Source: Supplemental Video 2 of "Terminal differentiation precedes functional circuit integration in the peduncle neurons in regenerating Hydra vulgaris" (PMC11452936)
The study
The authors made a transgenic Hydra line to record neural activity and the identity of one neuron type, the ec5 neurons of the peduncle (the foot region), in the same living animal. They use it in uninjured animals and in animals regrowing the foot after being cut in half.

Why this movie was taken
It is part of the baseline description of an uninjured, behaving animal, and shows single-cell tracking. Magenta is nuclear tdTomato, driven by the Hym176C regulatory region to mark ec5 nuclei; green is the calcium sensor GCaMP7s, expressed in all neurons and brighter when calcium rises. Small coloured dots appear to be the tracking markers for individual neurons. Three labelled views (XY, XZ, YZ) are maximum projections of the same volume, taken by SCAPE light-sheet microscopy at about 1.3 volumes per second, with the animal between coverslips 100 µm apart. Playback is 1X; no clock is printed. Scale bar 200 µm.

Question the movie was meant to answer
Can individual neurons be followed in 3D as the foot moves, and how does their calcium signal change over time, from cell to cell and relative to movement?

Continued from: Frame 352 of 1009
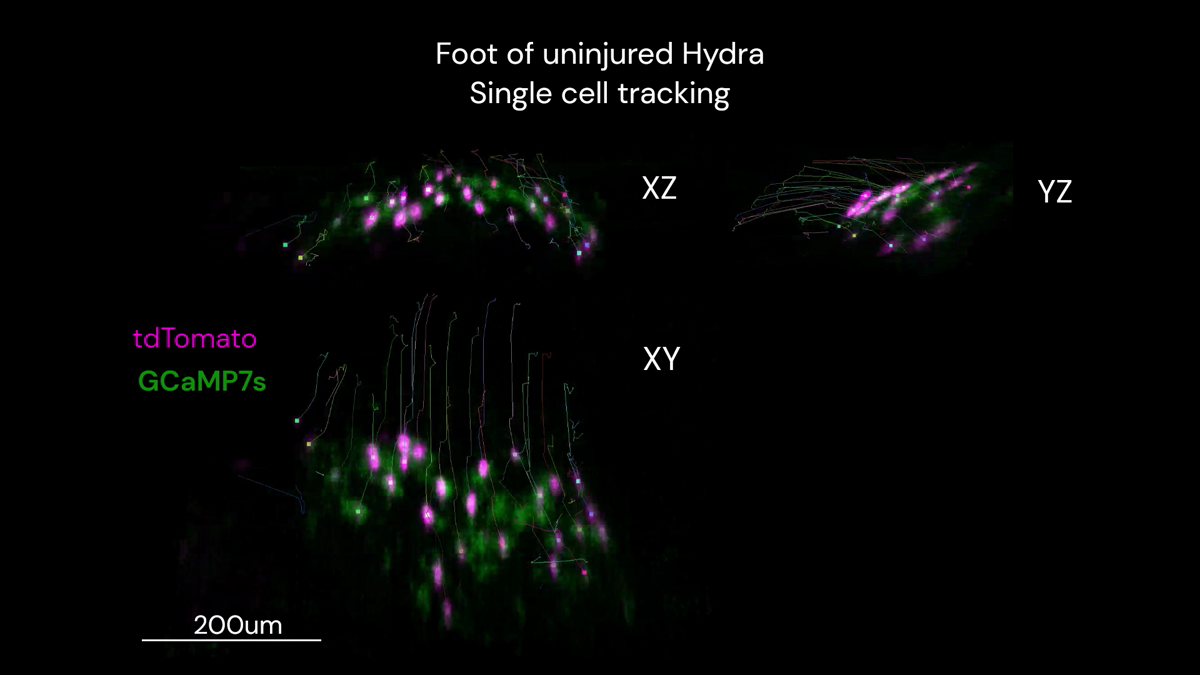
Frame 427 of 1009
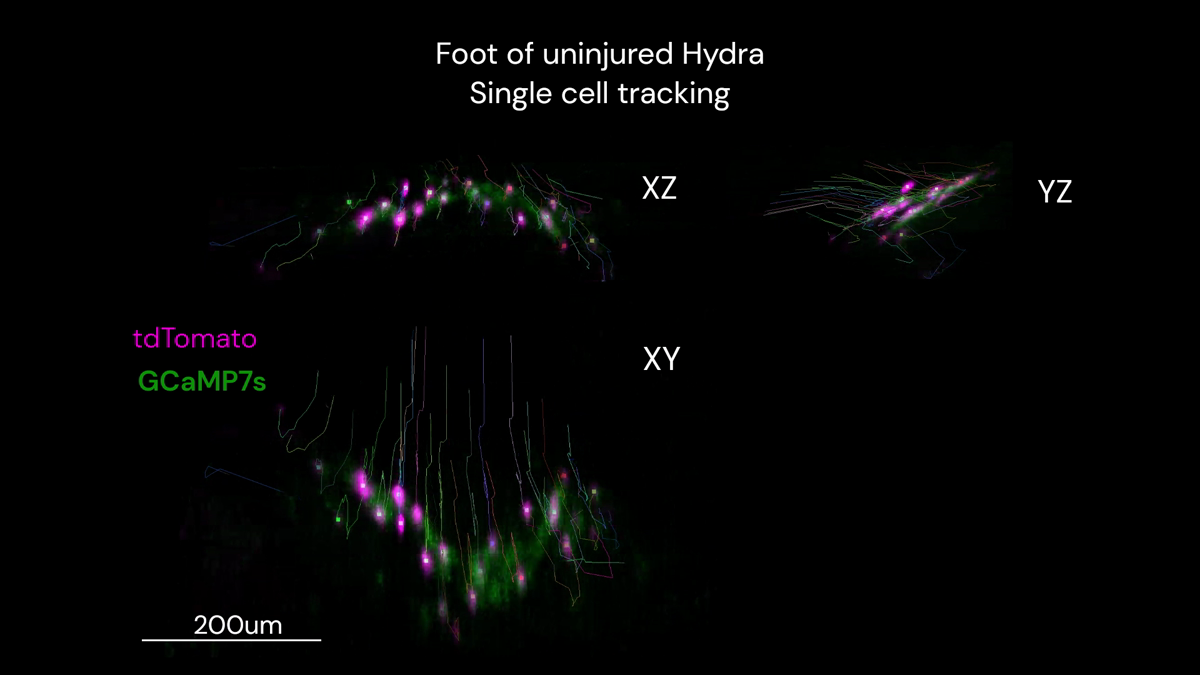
The nerve net fires a train of pulses that ratchets the foot shorter. Midline ec5 nuclei first retreat about 30 µm more, then rebound by about as much while GCaMP7s fades. Two tdTomato-negative cells flash during the rebound, after the pull-back, so they did not trigger it.

GCaMP7s then jumps within single volumes at about frames 370, 382, 394, 403 and 415, roughly 2–3 s apart, in the mid-foot net and several ec5 cells. The first pulse only halts the extension. The later ones are mostly followed, in the same or the next volume, by backward midline steps of about 6–17 µm, which add up to some 60 µm. Several jumps come while the tissue is still, or still advancing, so crowding cannot produce them and calcium leads the shortening here. The rhythm matches the 2–3 s between synchronous spikes recorded from ec5 neurons elsewhere (PMC8144215), and identifies this as one continuing contraction burst.

The flanks retreat much less than the midline, so the row of cells bows into a trough, and some flank cells shift outward, which fits uneven longitudinal ectodermal contraction. GCaMP7s is brightest in the mid-foot net and toward one flank; the weaker opposite side may be less recruited or deeper. The interval closes in a fade between pulses.

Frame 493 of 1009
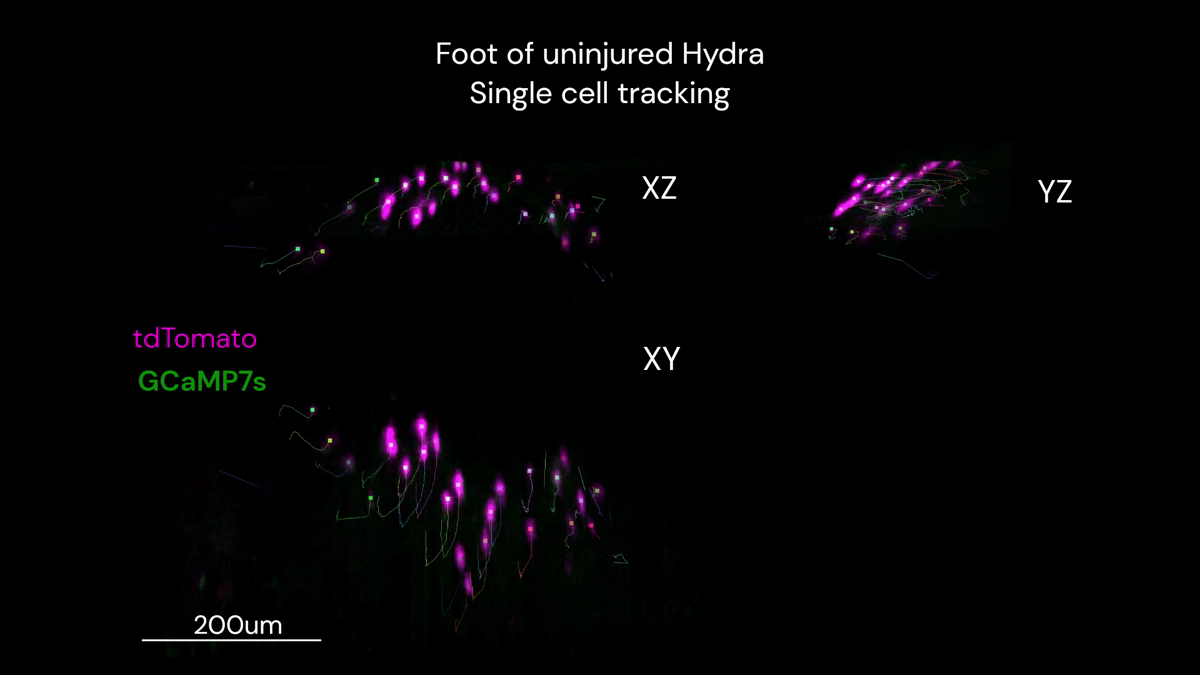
One last calcium pulse ends the burst, and the foot relaxes and re-extends only as calcium collapses. At about frame 433 GCaMP7s jumps within one volume across the mid-foot net and ec5 cells on both sides, yet midline nuclei retreat only about 4 µm. The longitudinal muscle is probably already near its shortest, or less responsive; ec5 firing without contraction has been seen elsewhere (PMC8144215). The signal then decays to almost nothing within about 8 s, an e-fold drop every 3–4 s, so part of this fall is probably the sensor clearing after firing stopped. tdTomato stays bright, so bleaching or depth poorly explains the loss.

Extension starts slowly as the signal disappears, then accelerates. Midline ec5 nuclei advance about 50–75 µm, more than half of it in a late surge, but most flank cells 20–45 µm, so the bowed trough partly flattens. One flank also draws in about 25 µm while the other barely shifts, which suggests narrowing combined with bending. This repeats the order seen after the first bout and supports ec5-linked drive holding longitudinal ectodermal muscle short; elastic recoil, circular endodermal fibres, or both may then lengthen the foot. A tdTomato-negative spot ahead of the ec5 cells glows briefly during extension, too faintly to assign it a role.

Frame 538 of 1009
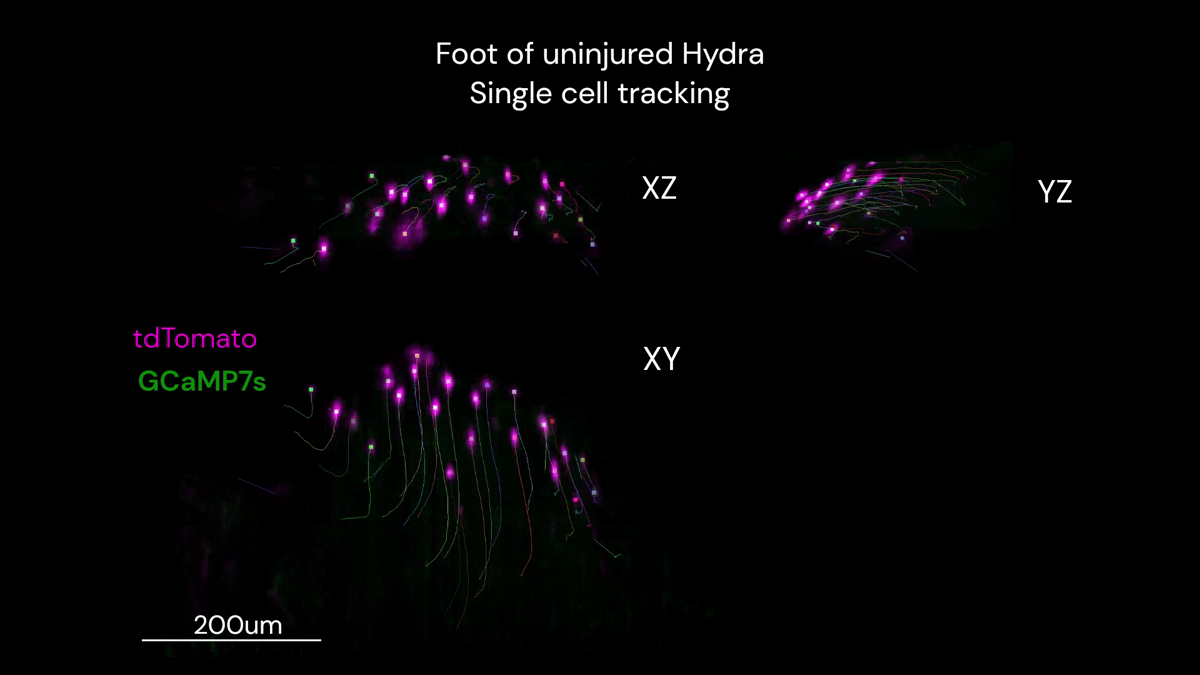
The foot keeps relaxing and elongates strongly while its ec5 circuit stays quiet. Mid-foot ec5 nuclei advance furthest, about 100–125 µm, those at the leading edge about 70–90 µm, and most flank cells only 25–60 µm. The mid-foot cells, held furthest back during the pulse train, thus catch up, and the trough becomes a forward-bowed dome. Travel is steady at first, then slows by roughly half in the last third, as expected if passive recoil is running down, although slow squeezing by circular endodermal fibres would look similar.

One flank draws in about 15 µm and the other barely moves, so narrowing again comes with bending. Leading-edge and some mid-foot nuclei also sink roughly 15–20 µm as the epithelial sheet slopes downward, reversing the rise seen during contraction; the leading tdTomato signal blurs there, probably from depth.

GCaMP7s shows no shared ec5 rise, only a weak overlap in one flank cell early on. Large foot movement therefore again occurs without a visible burst, which supports contraction, not extension, as the ec5-linked phase.

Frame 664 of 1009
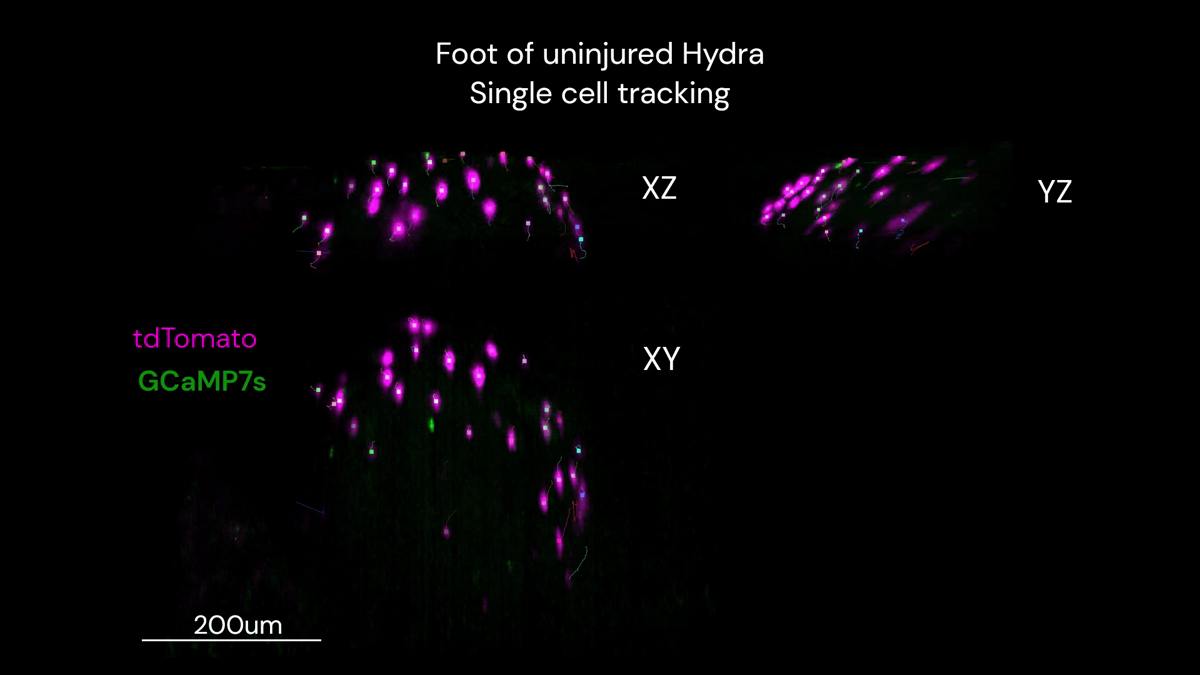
The foot reaches the end of its extension and then starts to slip back, with the ec5 circuit still quiet. Leading-edge ec5 nuclei advance about 35–40 µm, most of it early, and mid-foot cells 10–15 µm. They then stall and drift back roughly 5–15 µm. The slowdown noted last time therefore did lead to a plateau, as fits passive recoil running down.

Along one flank, the rearmost tracked cell moves about 30 µm away from the edge and some 15 µm inward while the edge hardly moves. That flank is probably being stretched and narrowed by tissue beyond the mapped cells, rather than contracting locally.

During the plateau, GCaMP7s builds in one tdTomato-negative cell in mid-foot and stays high into the backward drift; a weaker one appears later toward the opposite flank. Their sustained calcium without a shared ec5 rise supports a separate neuron type, but its role is unknown. Some bright ec5 nuclei have lost their markers, so tracking is incomplete.

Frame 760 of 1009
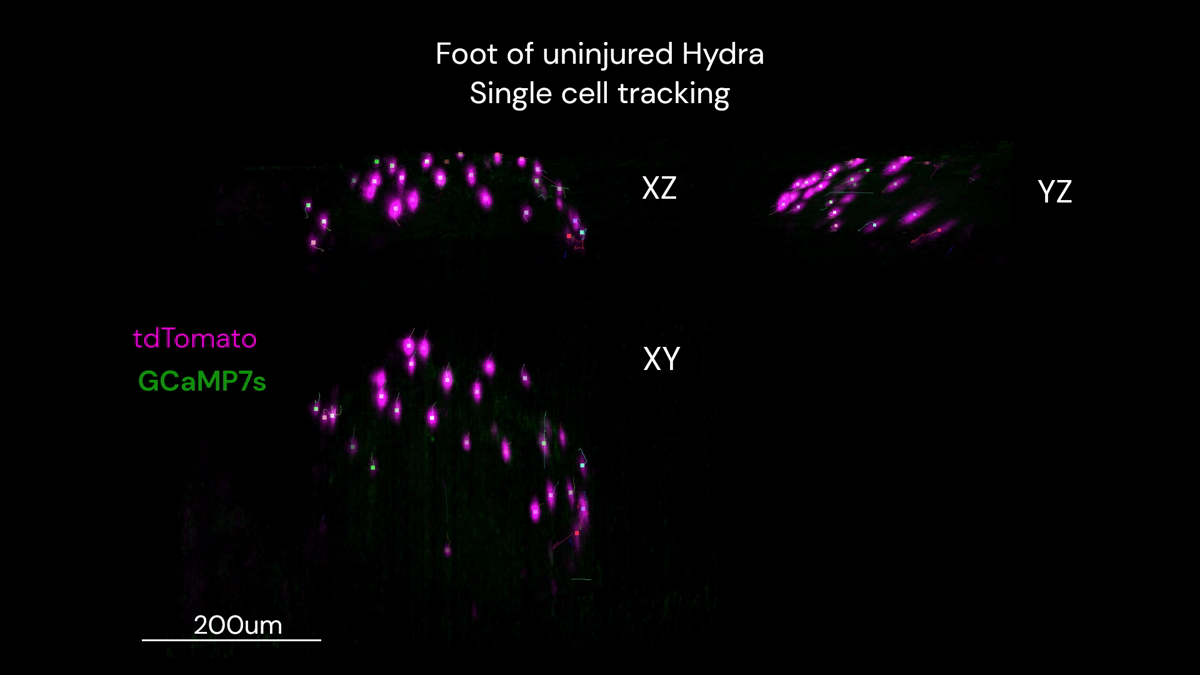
The foot keeps slipping back, then nearly stops, without a burst in its ec5 circuit. Ec5 nuclei at the leading edge retreat about 20–25 µm, those in mid-foot and on the flanks mostly 10–20 µm, and the rearmost midline cell about 20 µm. Roughly three-quarters of the edge retreat comes in the first third. Spacing between the edge and that rear cell barely changes, unlike in the bursts, so the tissue is probably pulled or tilted as a unit by muscle beyond the mapped cells. Deeper edge nuclei also rise about 15–20 µm, which fits a sheet drawn up its slope.

The tdTomato-negative mid-foot cell loses its GCaMP7s signal during the faster early slip, so its visible calcium rise is not needed to keep the foot retracted. Spots near one flank also fade early, and no shared ec5 rise follows. On the crowded opposite flank, some tracks make straight jumps unlike their neighbours' motion, probably identity errors rather than cell movement.

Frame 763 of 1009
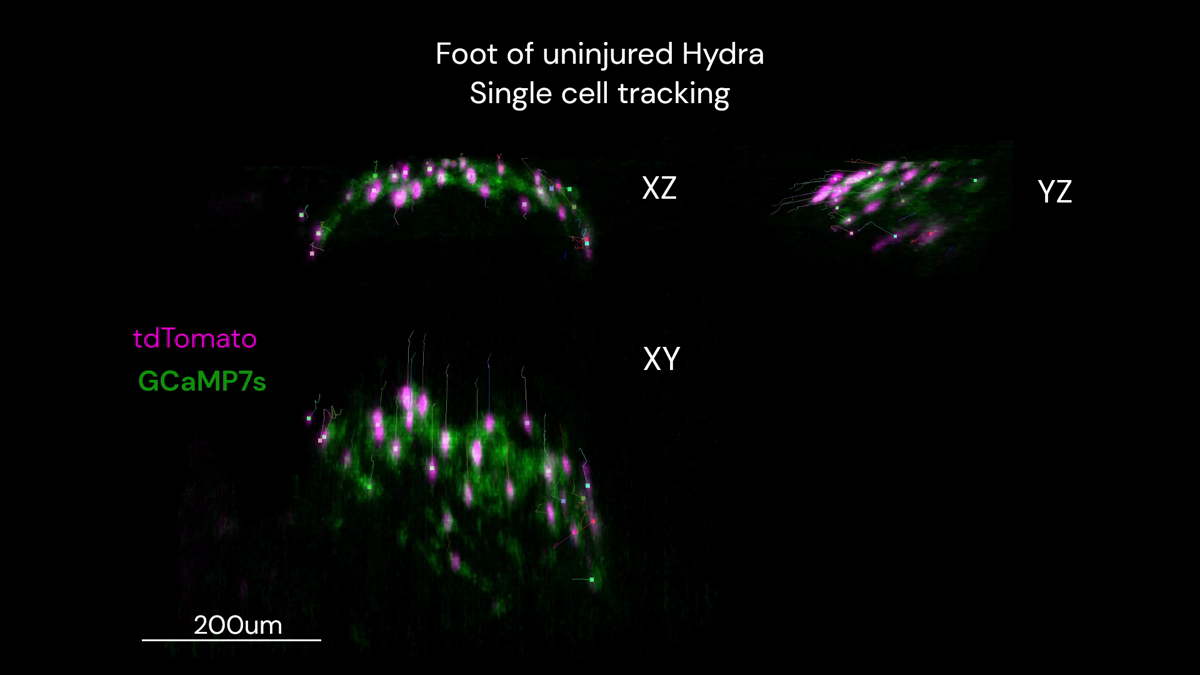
The nerve net fires again and the foot contracts abruptly, ending the quiet slip. Within three frames, ec5 nuclei at the leading edge and in mid-foot are pulled back mostly 50–70 µm, while most flank cells move 10–30 µm and the rear midline cell only about 10 µm. The edge-to-rear span thus shortens by about a fifth and the flanks spread slightly, as expected when longitudinal ectodermal fibres shorten a fluid-filled tube. The new track segments are nearly straight, so this is one quick pull.

GCaMP7s jumps from almost nothing to a signal along the whole epithelial arch, strongest in the diffuse mid-foot net. Several ec5 nuclei now overlap with it in both XY and XZ, others hardly, which suggests uneven recruitment, although projection mixes neighbouring cells. Crowding cannot explain so large a rise.

This repeats the earlier burst, again after a calcium-quiet backward slide, but sampling still hides whether calcium or shortening led.

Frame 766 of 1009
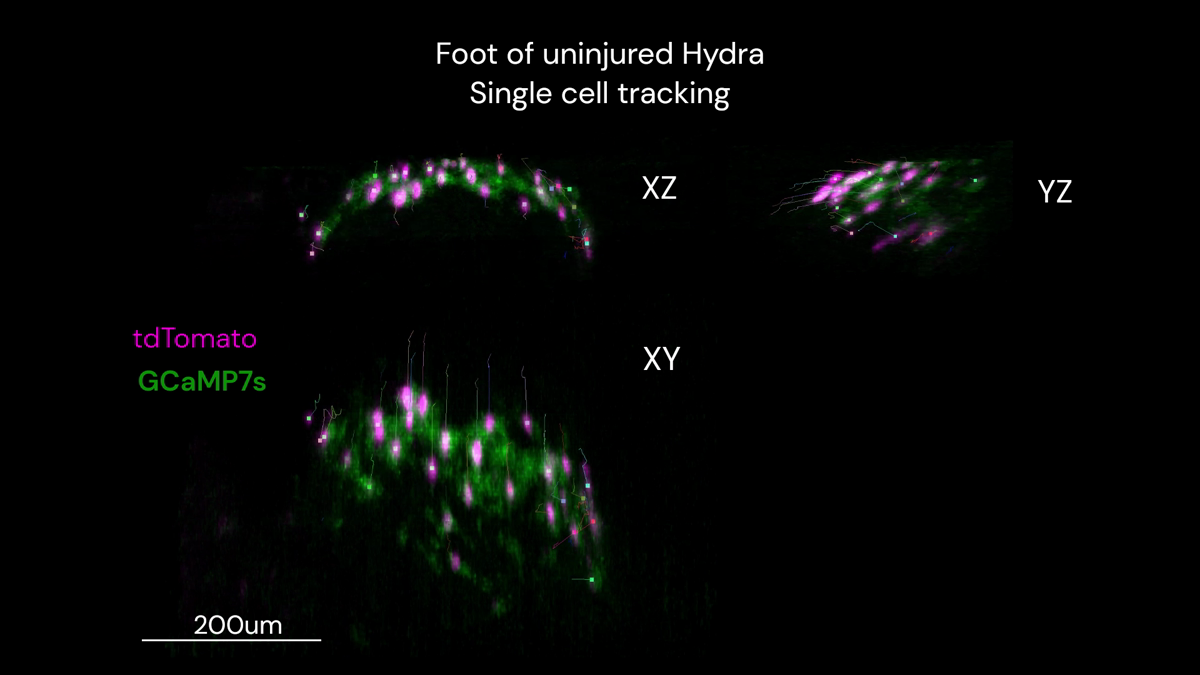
The contraction runs on past its first step as calcium starts to fall. Each volume stays on display for three frames, so the foot and net look frozen through frame 765; this is the same volume, not a muscle holding still or calcium at a plateau. In the next volume, due at frame 766, leading-edge ec5 nuclei are pulled back a further 35 µm or so and most mid-foot cells about 15–30 µm, while flank cells move mostly 10 µm or less and the rear midline cell about 5 µm. The span between edge and rear shortens again, as in the first step, so longitudinal ectodermal fibres within the mapped tissue are still shortening.

GCaMP7s keeps the same pattern along the arch and across the mid-foot net but has dropped by about a fifth to a quarter. Movement therefore outlasts the calcium jump, as it did after the earlier abrupt jump, which fits one firing event followed by a slower muscular pull; sensor decay hides any continuing drive.

The first jump and the first pull fell between two successive volumes, under a second apart, which is why their order cannot be read.

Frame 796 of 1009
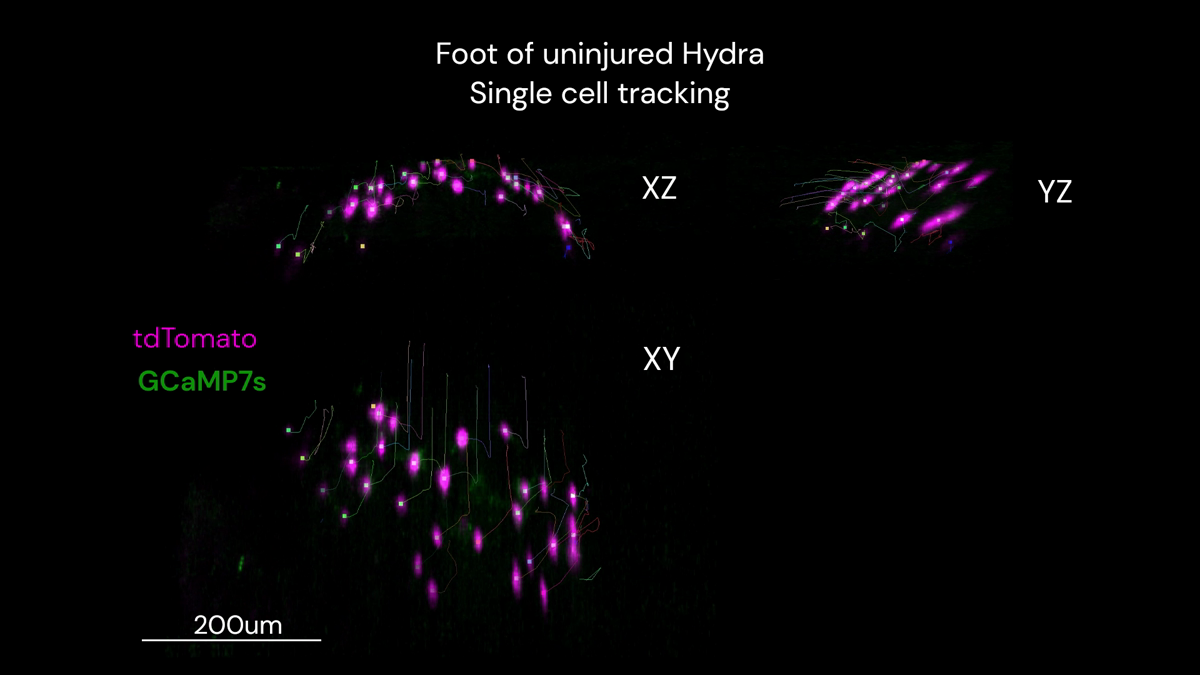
The foot's edge begins to relax as the nerve net falls quiet, while the tissue behind it is dragged back and the whole foot swings sideways. Leading-edge ec5 nuclei, now at their most retracted, advance by about 20 µm. Cells farther back retreat instead: the rear midline by about 25 µm, and one flank by up to 65 µm, mostly late in the interval. The span from edge to rear lengthens by roughly a third, as expected if local longitudinal ectodermal fibres let go while muscle farther up, perhaps in the body column, pulls from behind.

GCaMP7s decays smoothly across the arch and mid-foot net to near its quiet level in about 8 s, lingering longest in an ec5 cell on one flank, while tdTomato stays bright. No second strong pulse appears, so this looks like a single firing event whose signal is clearing, unlike the earlier pulse train.

Meanwhile nearly all nuclei shift about 30 µm sideways, and some toward one flank rise about 10–15 µm while several on the other sink slightly. The foot is therefore bending and probably turning somewhat about its long axis, through uneven muscle tone or pull from the body; some sideways shifts I called bending may also have been rolling.

A distant tdTomato-negative cell shows intermittent calcium as ec5 cells quiet, again suggesting a separate circuit.

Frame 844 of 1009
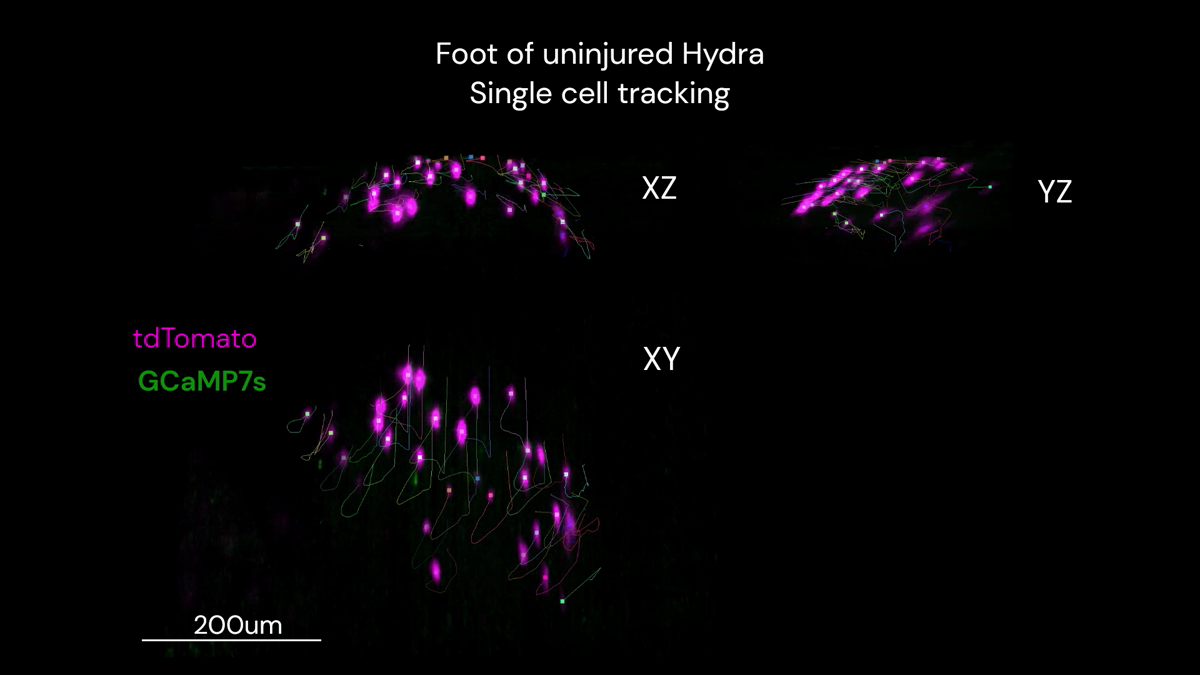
The foot relaxes and re-extends once its ec5 circuit is silent, the third time this order appears. The residual GCaMP7s across mid-foot is gone early on, and the nuclei then advance steadily, slightly faster toward the end. Mid-foot ec5 cells travel about 45–55 µm, leading-edge cells about 40–45 µm and the rearmost midline cell only about 20 µm. The edge-to-rear span thus lengthens by about a tenth, mostly behind mid-foot, as expected if longitudinal ectodermal fibres there are let go.

The earlier roll also partly unwinds: near-face nuclei swing back about 15–30 µm, curling their tracks into loops, while the flank that had sunk rises about 20 µm and draws in. The roll was therefore temporary, probably uneven muscle tone evening out.

The distant tdTomato-negative cell goes dark early while extension continues, and only faint tdTomato-negative spots glow later, so visible calcium in that cell is not needed to lengthen the foot. One flank track jumps straight, probably an identity error.

